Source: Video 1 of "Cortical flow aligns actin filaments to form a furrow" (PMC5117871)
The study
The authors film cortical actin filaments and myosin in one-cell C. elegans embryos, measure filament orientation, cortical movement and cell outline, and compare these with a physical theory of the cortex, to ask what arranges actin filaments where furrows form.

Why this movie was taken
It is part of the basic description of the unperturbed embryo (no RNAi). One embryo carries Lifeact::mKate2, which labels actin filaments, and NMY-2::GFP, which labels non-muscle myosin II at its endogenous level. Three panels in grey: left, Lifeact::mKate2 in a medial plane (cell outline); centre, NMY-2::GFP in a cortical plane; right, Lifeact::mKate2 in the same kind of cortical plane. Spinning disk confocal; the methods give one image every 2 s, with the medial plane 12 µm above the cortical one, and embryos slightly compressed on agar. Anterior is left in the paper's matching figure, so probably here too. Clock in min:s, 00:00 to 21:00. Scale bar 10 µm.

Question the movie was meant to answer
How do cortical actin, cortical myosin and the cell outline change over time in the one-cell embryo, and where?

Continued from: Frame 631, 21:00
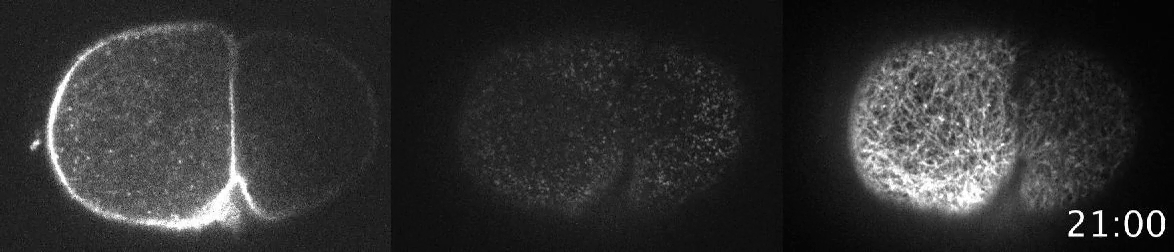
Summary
The zygote shapes itself with a thin cortex in which NMY-2 pulls on crosslinked actin. At 00:00 contractile foci cover most of the surface and gather actin into nodes. From about 01:24 the posterior loses foci, probably because a sperm-centrosome cue lowers RhoA activity. Cortex then flows anteriorly, fastest around 03:40–04:40: roughly 8–10 µm/min in the posterior, 5 µm/min at the domain boundary and 1–2 µm/min farther forward. The network shortens, and filaments at the boundary turn transverse. A pseudocleavage furrow forms there, peaks at about 07:12–08:56, relaxes as flow stops and reverses (08:40–09:00), and is gone by 11:20. Anterior foci outlast the flow, coarsen from 08:16 and disperse by about 10:30.

During maintenance the cell is smooth, with dense anterior actin and fine anterior NMY-2 puncta. Anterior flow resumes at about 15:12, NMY-2 gathers in an equatorial band by 15:40, transverse actin follows, and ingression starts at 16:24–16:36. The anterior cortex rotates around the long axis at up to 10–12 µm/min near 17:00. One flank's cleft crosses the cell by about 20:00. AB looks richer in actin than P1, but Lifeact::mKate favours AB and probably exaggerates this (PMC6679585).

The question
The movie answers this clearly as a description of one embryo. Actin goes from nodes (00:00) to transverse filaments just anterior to the domain boundary (03:00), then to unaligned mesh, and aligns again at the equator (16:16–16:24). NMY-2 goes from widespread foci to anterior foci, then fine puncta, then a cytokinetic band. The outline ingresses twice, each time where filaments had aligned.

It answers only partly what aligns them. Convergence accompanies both alignments, supporting compression, and the slowly drifting, unaligned boundary at 14:28 forms no furrow. Pseudocleavage lacks a myosin ring, so a continuous one seems unnecessary there. In other work, cytokinetic rings assemble when flow is severely reduced (PMC7546906), so compression may matter more for pseudocleavage. Tension is not measured, and oriented assembly is not excluded.

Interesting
1. Pseudocleavage folds drift anteriorly, flatten and are replaced behind (03:52–05:44). The furrow may be a standing zone of compression through which cortex passes. I am fairly sure of the replacement, less of the cause. Photobleached cortical marks could show whether cortex crosses the furrow, and slowing flow with temperature-sensitive *nmy-2* should reduce turnover of folds.

2. Compact anterior actin clusters appear by 11:36 without matching NMY-2 foci, and later persist mainly at the boundary and anterior rim. Their timing matches known anterior filopodia (PMC6679585), so they could be filopodial bases. I am confident that they form, but their identity is a guess. Co-imaging CYK-1, membrane and Lifeact::GFP, then depleting CYK-1 or Arp2/3, would test it.

3. The same side of the medial outline makes the deepest pseudocleavage cleft (09:20) and leads cytokinesis, and the anterior cortex rotates toward it. In the same paper's *nop-1(RNAi)* embryo, which makes no pseudocleavage furrow, both sides close and I find no sustained rotation; its *ani-1(RNAi)* embryo still begins from one flank. A retained lateral bias, rotation, compression or chance could explain this. Confidence is low with one embryo each. Scoring many embryos in 3D, with and without compression, would tell.

